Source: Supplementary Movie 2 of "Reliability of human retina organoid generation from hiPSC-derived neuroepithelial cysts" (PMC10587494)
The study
The authors grow retina organoids from human induced pluripotent stem cells (hiPSCs) and test how efficient and reproducible their method is across several hiPSC lines. The method starts by dissociating adherent, undifferentiated hiPSC colonies into small cell clusters and embedding these in Matrigel.

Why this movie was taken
It documents the first step of the method. Freshly dissociated clusters of a reporter hiPSC line (AICS-0023), in which the tight junction protein TJP1 is tagged with mEGFP, were embedded in Matrigel in a glass-bottom dish and kept at 37°C and 5% CO2. There is no experimental perturbation. Left panel: transmitted light, labelled phase contrast (grey). Right panel: TJP1-mEGFP fluorescence (green), taken on a spinning disk confocal with a 20x objective. The movie opens with a title card. Imaging began on differentiation day 0, one frame per hour; a clock in hours is printed at top left. Scale bar 25 µm.

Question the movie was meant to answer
How does an embedded cell cluster change in shape and organisation over time, and where and when does the TJP1 signal appear within it?

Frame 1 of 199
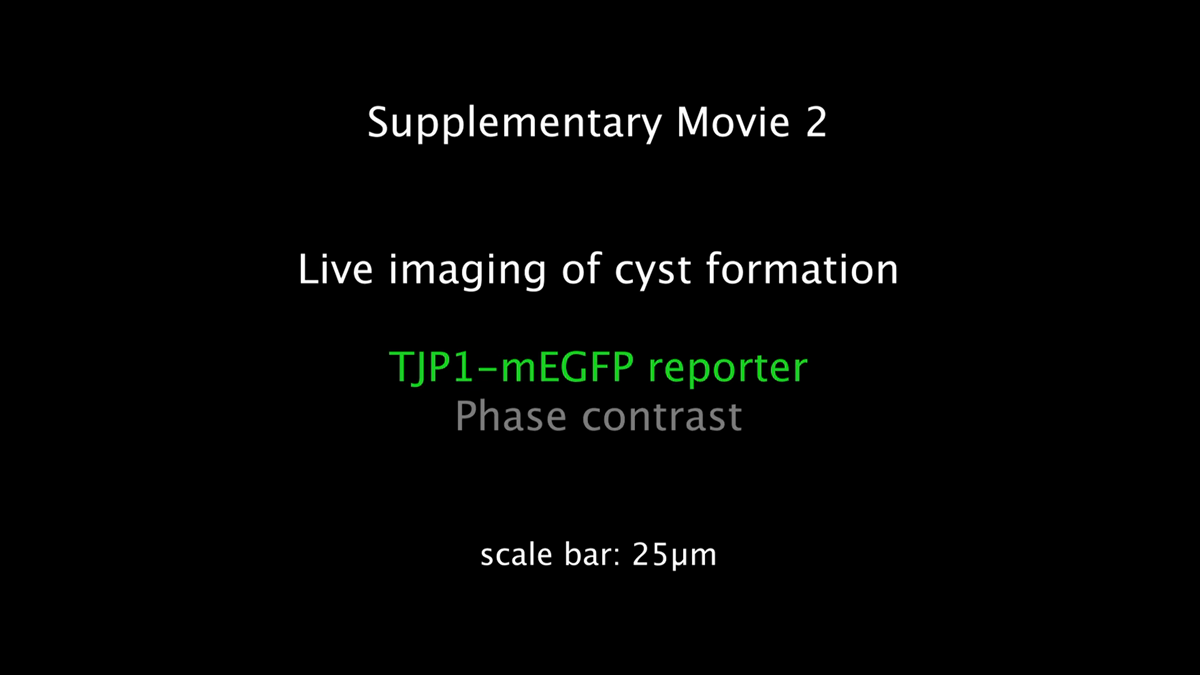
The system is a small cluster of undifferentiated human iPSCs, cut out of a flat epithelial colony and suspended in Matrigel. In such colonies the cells are joined by E-cadherin, with tight junctions ringing their free apical surfaces; dissociation disrupts that layout. Matrigel then supplies laminin and collagen IV on every side, which integrins can read as a basal cue. In other work, pluripotent cells given this cue turn their apical sides inward, deliver membrane and apical proteins such as podocalyxin to a shared central site, and open a fluid-filled lumen there.

TJP1 (ZO-1) is the scaffold linking claudins and occludin to actin at the apical-lateral border. Because the mEGFP is fused to TJP1 itself, the signal reports where the protein gathers: a concentrated focus or ring would mark junctions and an apical surface, while diffuse signal would suggest unassembled protein. The movie therefore tests whether polarity appears at one site or several, and whether it precedes visible hollowing.

No cells are shown yet, only a title card, so the cluster's starting state cannot be judged. The card names the process "cyst formation", which is the authors' description. Presumably the freshly embedded cells are still compact and without a lumen.

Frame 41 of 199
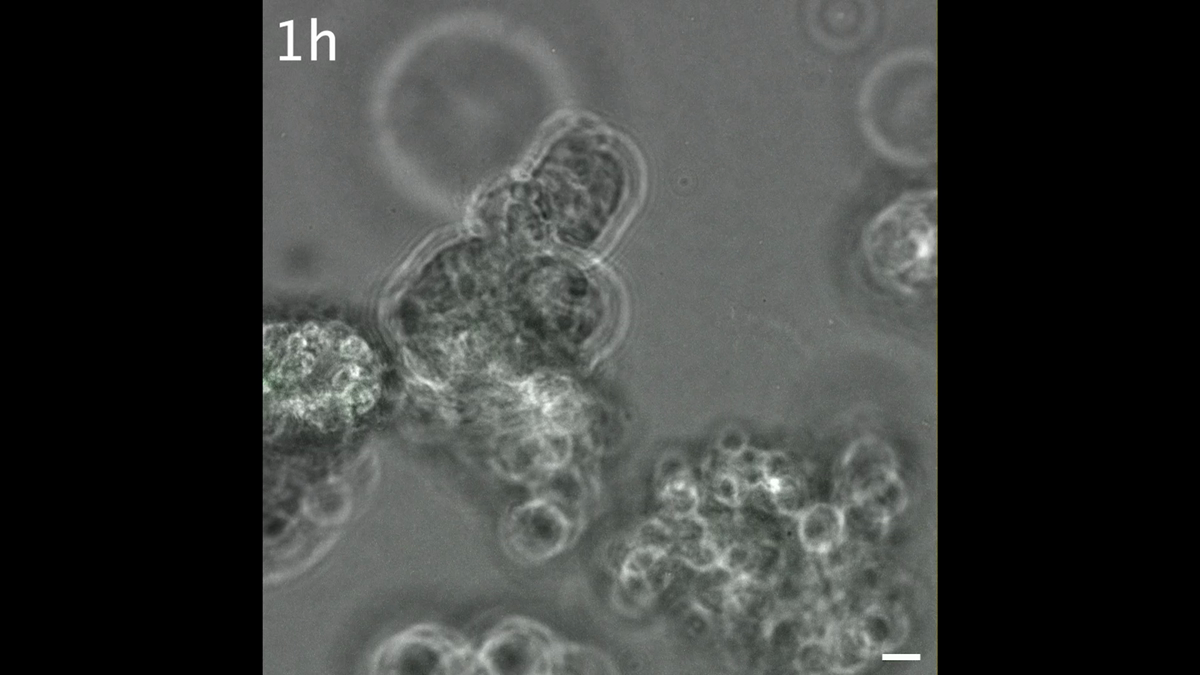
An hour into imaging, the iPSCs are still in the fragments left by dissociation and have not yet organised around a lumen. The field holds several clusters rather than the single one I described earlier, and they differ in cohesion. The central aggregate is lobed, with smooth, compact outlines in which individual cells are hard to separate, so its cells probably kept much of their cadherin adhesion; the lobes may be folded or stuck-together pieces of colony sheet. A neighbouring cluster is a loose heap of rounded bodies, which could be cells that lost contacts, or stressed, blebbing cells. This frame cannot tell which.

TJP1-mEGFP is only faint and diffuse, most evident in the cluster at the edge of the field, with no distinct ring or central focus. Junctions from the parent colony were probably disrupted or dispersed, although out-of-plane junctions could be missed. There is thus no visible sign yet of a shared apical site, and Matrigel contact has had little time to act.

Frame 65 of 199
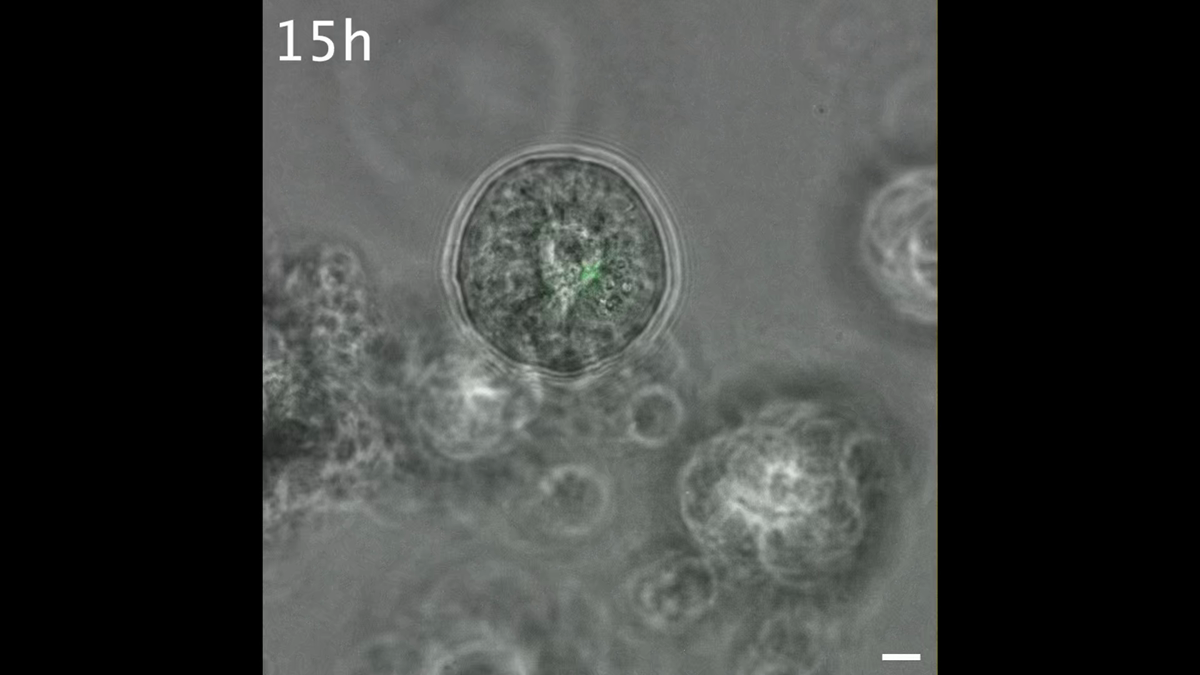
The iPSC cluster has rounded up into one cohesive body and is now gathering TJP1 into a sharp internal focus, a sign of a shared apical domain. Rounding came first and fast: the lobes had largely merged by 3 h, leaving one cleft, and formed a near-sphere about 130 µm across by 6-8 h. Cadherin adhesion and cortical actomyosin tension probably drive this, minimising exposed surface much as a liquid drop does.

TJP1 shows a weak, passing enrichment as soon as the cluster is round. At 6-8 h a faint arc lies inside it, off-centre and away from the Matrigel-facing edge, then fades by 9-11 h. It may be old apical surface folded in when the lobes closed, or an early junction site that dispersed or left the focal plane.

A paler central zone emerges from about 9-10 h, a TJP1 haze returns over it by 12-14 h, and by 15 h a compact focus lies beside it. This fits inward-directed polarity. No clear lumen is visible, so TJP1 seems to concentrate before obvious hollowing.

The loose neighbouring heap also compacted, so many of its cells could still adhere; the cluster at the opposite edge remains granular.

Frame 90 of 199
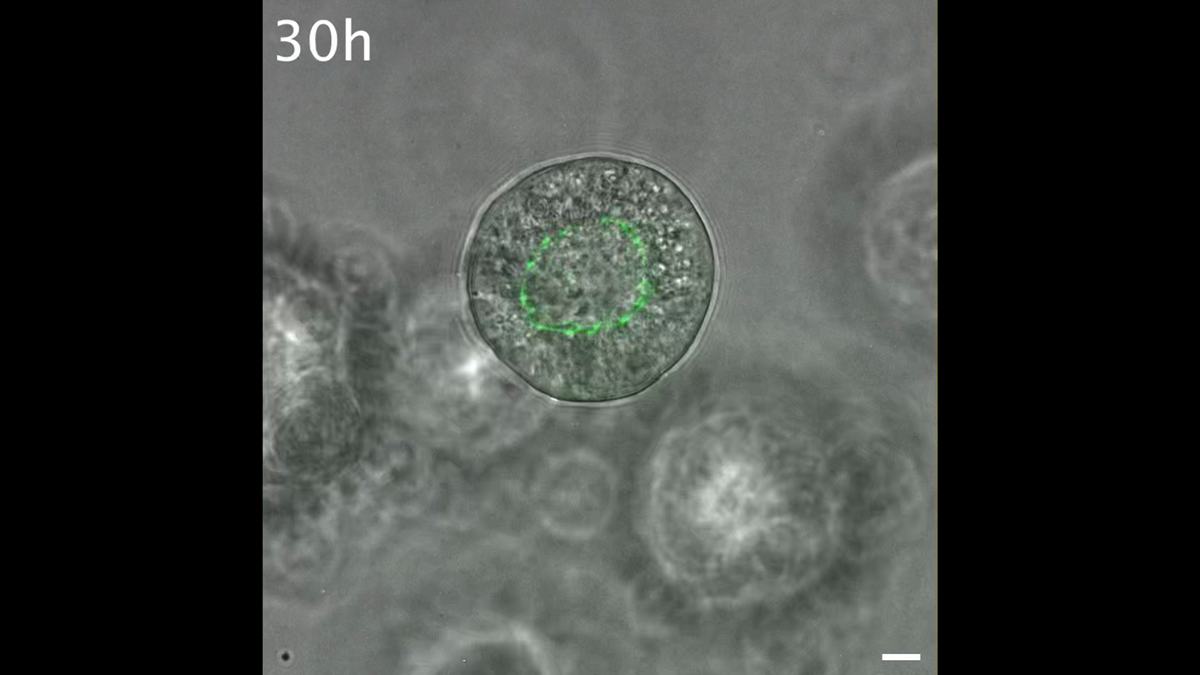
The iPSC cluster has become a polarised epithelial cyst, with its apical side facing one shared internal cavity. TJP1 spreads from the central focus into a patchy net of polygons over the paler centre by 18-20 h, breaks into a gapped, looped outline at 21-22 h, and nearly closes into a dotted ring by 23-24 h. The ring then brightens and widens to about 80 µm across by 30 h. The polygons fit junction belts around many apical faces seen nearly face-on, though several small apical pockets about to merge could look similar.

The young apical border is not yet stable. At 23 h several TJP1 strands converge on one bright point drawn deep into the wall, within about 20 µm of the basal surface, and an hour later it is gone. This could be a narrow cleft or the apical end of a cell pulled basally.

The dots fit junction belts cut where neighbouring cells meet, and the faintly radial wall suggests elongated epithelial cells. The centre still looks grainy, probably from overlying cells, so the lumen is inferred from TJP1.

The whole cyst widened from about 143 to 167 µm. If both are near-spherical, the cavity supplies only a quarter to a third of that added volume, so cell growth and division probably supply most of it.

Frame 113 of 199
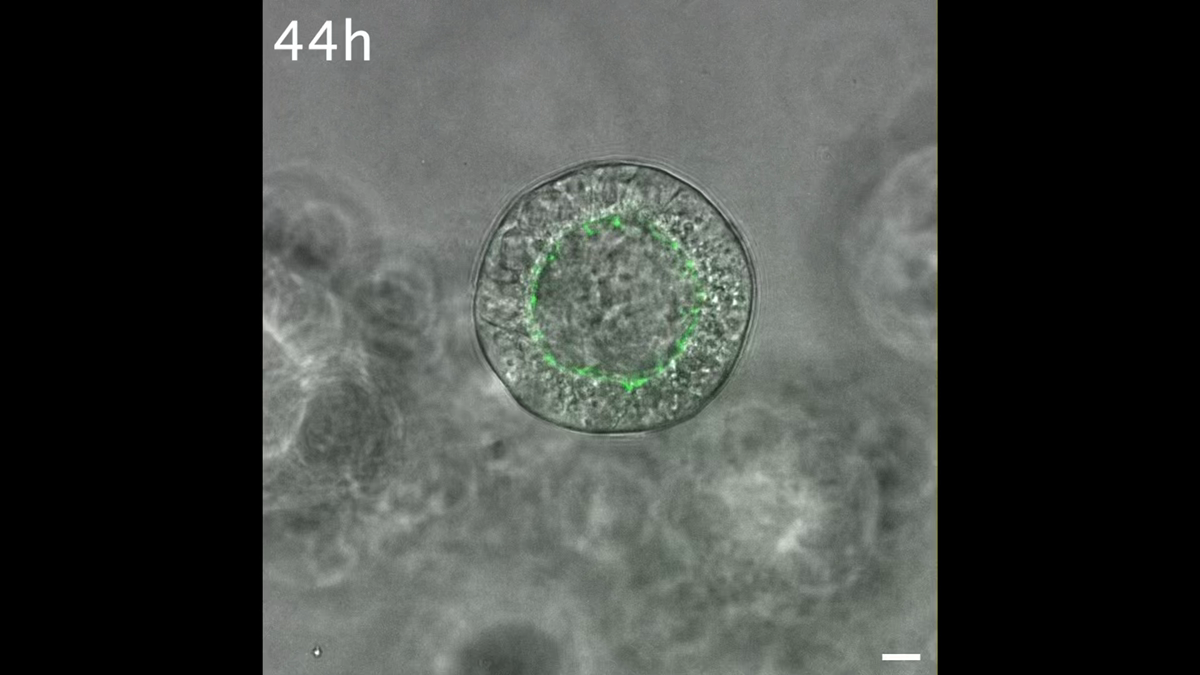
The iPSC cyst enlarges its apical cavity while its tissue keeps growing. Between 30 and 44 h the TJP1 ring widens from about 79 to 111 µm and the whole cyst from about 167 to 187 µm, so the wall thins from roughly 44 to 38 µm. If both are near-spherical, cavity volume almost triples and tissue volume rises by about a quarter; because there is far more tissue, the two add similar volumes. Fluid entering behind junctions and proliferation therefore both probably contribute. Neither sealing nor pressure is tested here, and in a mouse epiblast model luminal pressure was negligible (PMC12238380).

The apical boundary repeatedly forms transient points. At 32 h a TJP1-rich spur crosses some two thirds of the wall and is gone by 33 h; other points appear elsewhere at 34, 36 and 37 h. They could be clefts, or cells whose apical ends are briefly dragged basally. The outline is D-shaped at 34 and 37 h, has one flat side at 42 h, and is nearly circular at 44 h, so junctional tension seems to be rebalanced rather than rising smoothly.

TJP1 stays apical while radial boundaries sharpen in parts of the wall, supporting an elongated epithelium. A small round body on the basal surface at 32-38 h could be a bleb or shed cell.

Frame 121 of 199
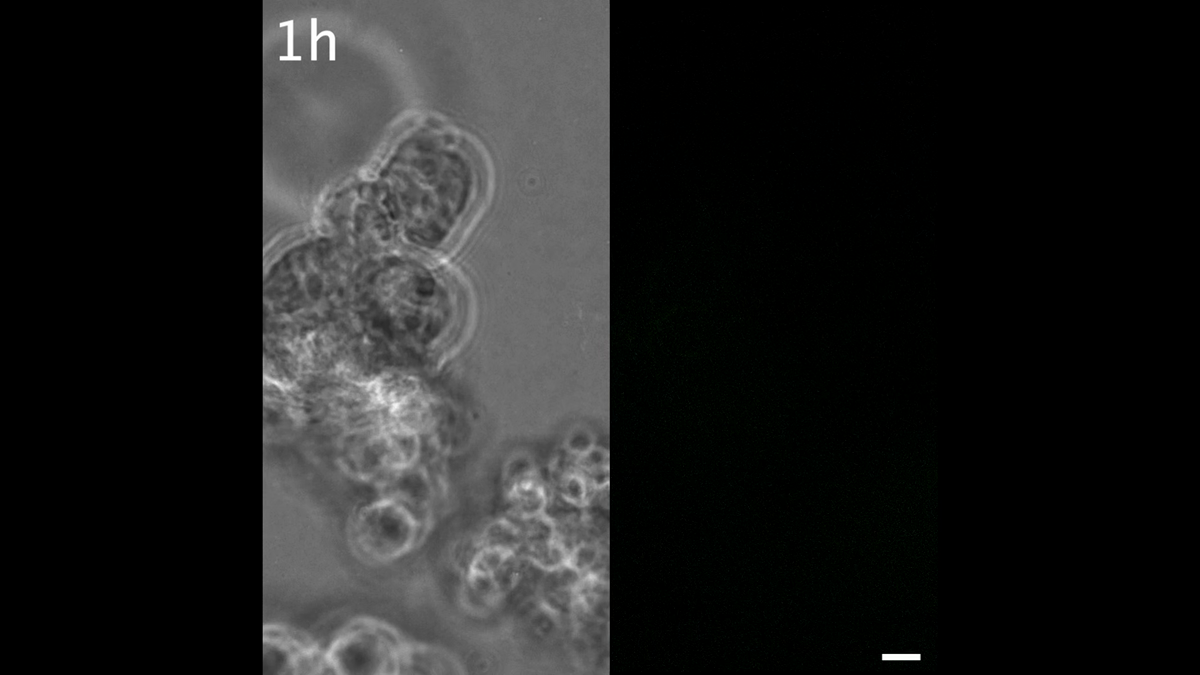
This is a return to the start rather than a cyst collapsing. The 44 h cyst is held unchanged, then the clock reads 1 h again and the same freshly embedded iPSC cluster reappears with its channels side by side, its lobes and neighbours matching the first sequence. It is therefore a second view of one cluster, not an independent repeat.

The iPSCs are again in an irregular fragment of mixed cohesion. Smooth lobes, each roughly 60-80 µm across, meet at a narrow junction beside a few looser cells, so cadherin contacts within each lobe probably survived dissociation. A nearby heap of rounded bodies looks less tightly joined, or stressed. No lobe shows a clear cavity.

TJP1-mEGFP alone is almost undetectable, with no ring or focus. That does not mean the protein is missing: scaffold dispersed through the cytoplasm could fall below a display set for bright junctions. At 1 h, then, no concentrated apical junction belt is visible in this plane.

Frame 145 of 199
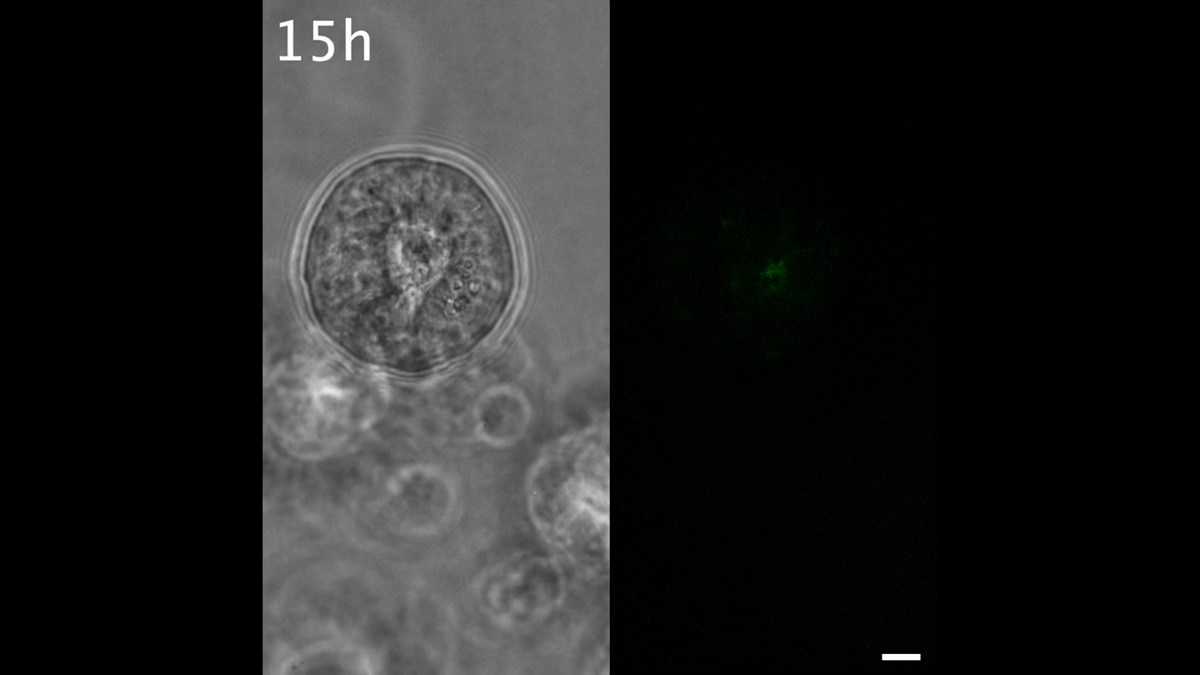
The iPSC cluster goes from a folded fragment to a rounded, inwardly polarising aggregate. These are the same hours as before, but the separated channels show when TJP1 moves relative to cell shape.

The lobes merge to one cleft by 3 h and round up by 5-8 h. A pale centre appears at about 9-10 h and stays distinct through 15 h, so cohesion is restored before internal order is obvious in transmitted light.

TJP1 makes a weak first appearance at 6-8 h as an arc inside the cluster, some 20 µm off-centre, and dims again by 9-11 h. It could be apical membrane trapped by the closing cleft, an early site that broke up, or a structure drifting through the focal plane. A haze returns over the pale centre at 12-14 h, then condenses by 15 h into a small branched focus with a few weaker spots nearby. A branched shape fits junction strands converging where several apical tips meet, probably existing scaffold being recruited, though new synthesis or a focus shift could contribute. The focus borders the pale zone within about 20 µm of the cluster's middle. Small round bodies beside it could be vacuoles or dying-cell fragments.

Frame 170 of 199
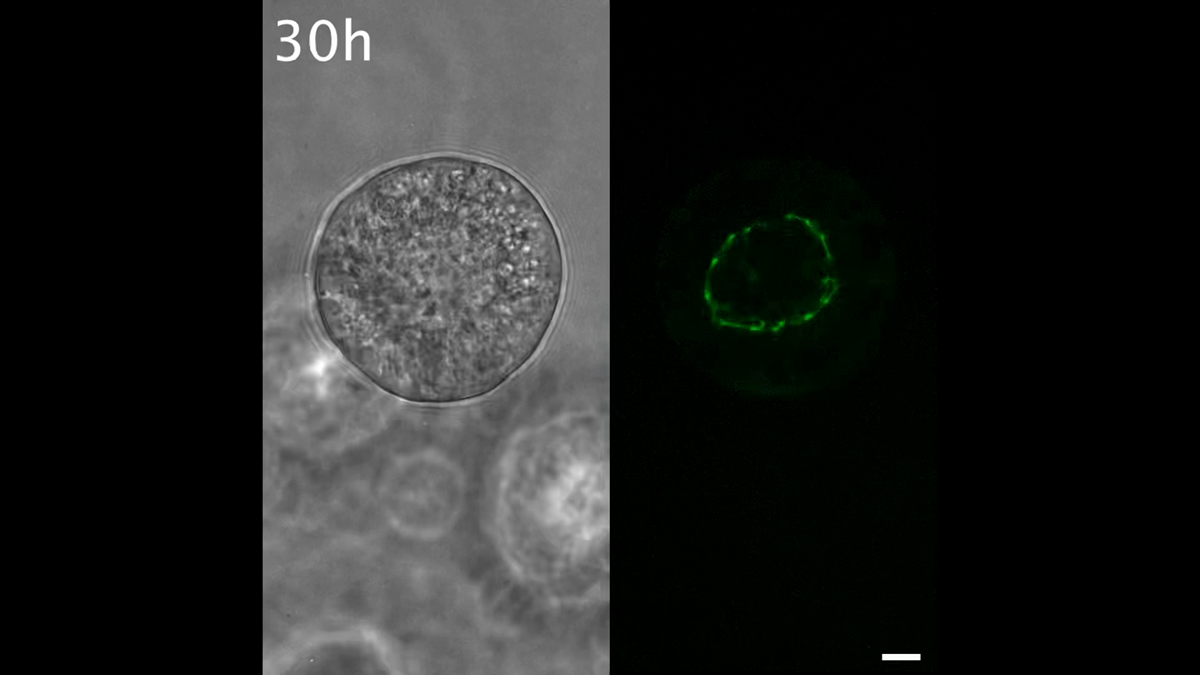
The iPSC cluster joins its scattered apical junctions into one continuous border around an internal cavity. Seen alone, TJP1-mEGFP lies mainly in a small branched patch with faint strands at 17 h, then forms a net of polygons at 18-20 h. A gapped outline appears at 21-22 h, is nearly closed by 23-24 h, and brightens clearly by 27-28 h.

The border remodels as it closes. At 23 h it is drawn into a sharp point more than halfway through the wall, with several strands fanning out from a bright tip, and by 24 h the outline is compact again. Shared tension on one vertex, or a cell whose apical end is pulled basally, would look like this. The 28 h ring also has straight stretches between bright spots, as if tension runs along the junctions. TJP1 in the wall stays faint, and the Matrigel-facing surface never gains a bright belt.

The ring surrounds the pale centre at 21-24 h, so the two probably mark the same cavity. The centre then loses contrast at 29-30 h while TJP1 stays sharp, so transmitted light alone becomes a poor guide. A roughly cell-sized body appears at the basal surface by 21 h, lies just outside it at 26-27 h and is gone by 28 h, perhaps shed or moved out of focus.

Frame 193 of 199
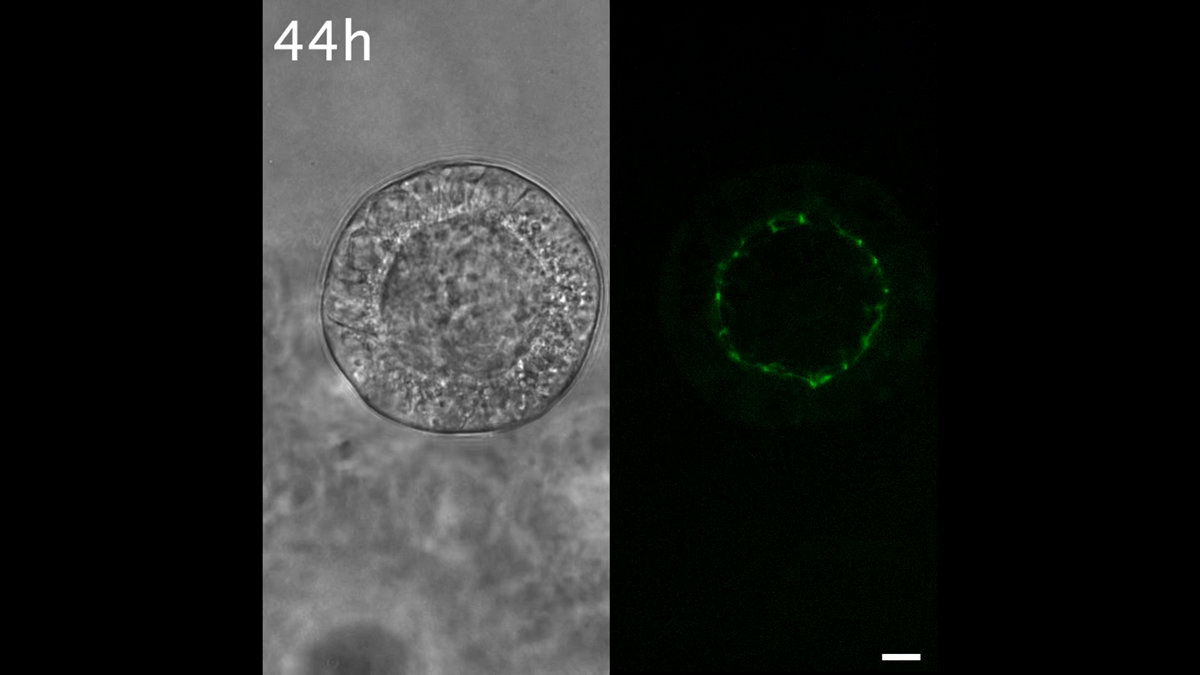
The iPSC cyst now has a cavity whose edge can be recognised without its junction marker. This is the 30-44 h stretch replayed, so the expansion isn't new evidence, but separating the channels adds timing. TJP1 already outlines the apical border at 30 h, when transmitted light shows little contrast between centre and wall. The centre, once paler than the wall, turns slightly darker from about 32 h; an inner edge emerges at about 35-37 h and is crisp along much of the wall by 44 h, where its roughly 110 µm span matches the TJP1 ring. This strengthens the lumen reading. Enlargement and an aligned apical surface probably make the edge visible, although focus may contribute.

The 32 h TJP1 spur crosses about two thirds of the wall and points at the round basal body, which first appears in that hour. A cell leaving basally could have dragged its junctions outward. However, the spur is gone an hour later while the body stays, and further points at 34 and 36 h aim elsewhere, so passing clefts or junctional tension peaks remain possible. Each point relaxes within about an hour, and the Matrigel-facing side never gains a TJP1 belt.

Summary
Human iPSCs kept in small clusters and surrounded by Matrigel rebuilt themselves into a hollow epithelium with its apical side inward. At 1 h the cluster was a lobed fragment with no concentrated TJP1. Its lobes merged by 3 h and rounded up by 5-8 h, probably through cadherin adhesion and cortical tension. A faint TJP1 arc showed inside it at 6-8 h and faded. A pale centre appeared at about 9-10 h, and TJP1 condensed into a small branched focus near the middle by 15 h. This became a polygonal net by 18-20 h, a gapped outline at 21-22 h and a nearly closed dotted ring by 23-24 h, as expected of junction belts closing around a shared apical surface. The cavity then grew: from 30 to 44 h the ring widened from about 79 to 111 µm and the cyst from about 167 to 187 µm, so the wall thinned. Fluid entry and tissue growth probably both contributed. The second half of the movie replays the same cluster with its channels separated.

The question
The cluster changes from a lobed fragment to a compact sphere, then to a thick-walled, roughly spherical cyst with one central cavity. TJP1 is weakly and briefly enriched inside it at 6-8 h, concentrates near the middle by 15 h (frames 65 and 145), passes through a net and gapped outline at 18-22 h, and forms a ring by 23-24 h (before frames 90 and 170). It still lines the cavity at 44 h (frames 113 and 193), and no belt appears on the Matrigel-facing surface. The answer is clear for this cluster in this plane, but partial in general: it is one TJP1 cluster, and dim or out-of-plane junctions leave the first site uncertain. The same paper's actin-reporter movie agrees broadly: its cluster rounds by about 4 h, actin gathers centrally by about 7-8 h, and a lined cavity is clear by about 20 h. In other work, human ES cell clumps in Matrigel formed cysts with an apical lumen within 24 h (PMC3554725).

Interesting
1. The polygonal TJP1 net precedes the ring. It could be one apical surface seen face-on, or several small lumens about to merge. The net is clear, but its meaning is uncertain. Hourly z-stacks with a podocalyxin reporter would separate these.

2. The cavity nearly triples in volume from 30 to 44 h, while tissue volume rises by about a quarter (assuming near-spheres). Because there is far more tissue, each adds a similar absolute volume, so the movie does not show that fluid pressure outweighs growth. In a mouse epiblast model, luminal pressure was negligible (PMC12238380). Blocking ion transport, blocking proliferation, and puncturing the cyst to watch for recoil would test this.

3. The apical border repeatedly throws out sharp TJP1 points that last about an hour: one at 23 h reaches within 20 µm of the basal surface, and others follow at 32, 34, 36 and 37 h. The points are clear, but their cause is unknown. Clefts, division, or cells leaving basally are candidates; the 32 h point aims at a new basal body, yet the others have no such partner. Imaging every few minutes with membrane and nuclear labels would tell.

4. One side of the wall looks richer in granules at 44 h, yet TJP1 still lines the cavity there. They could be dying-cell remnants, vacuoles or lipid, perhaps inherited from dissociation damage. I have low confidence in any of these; caspase and lipid dyes would help.

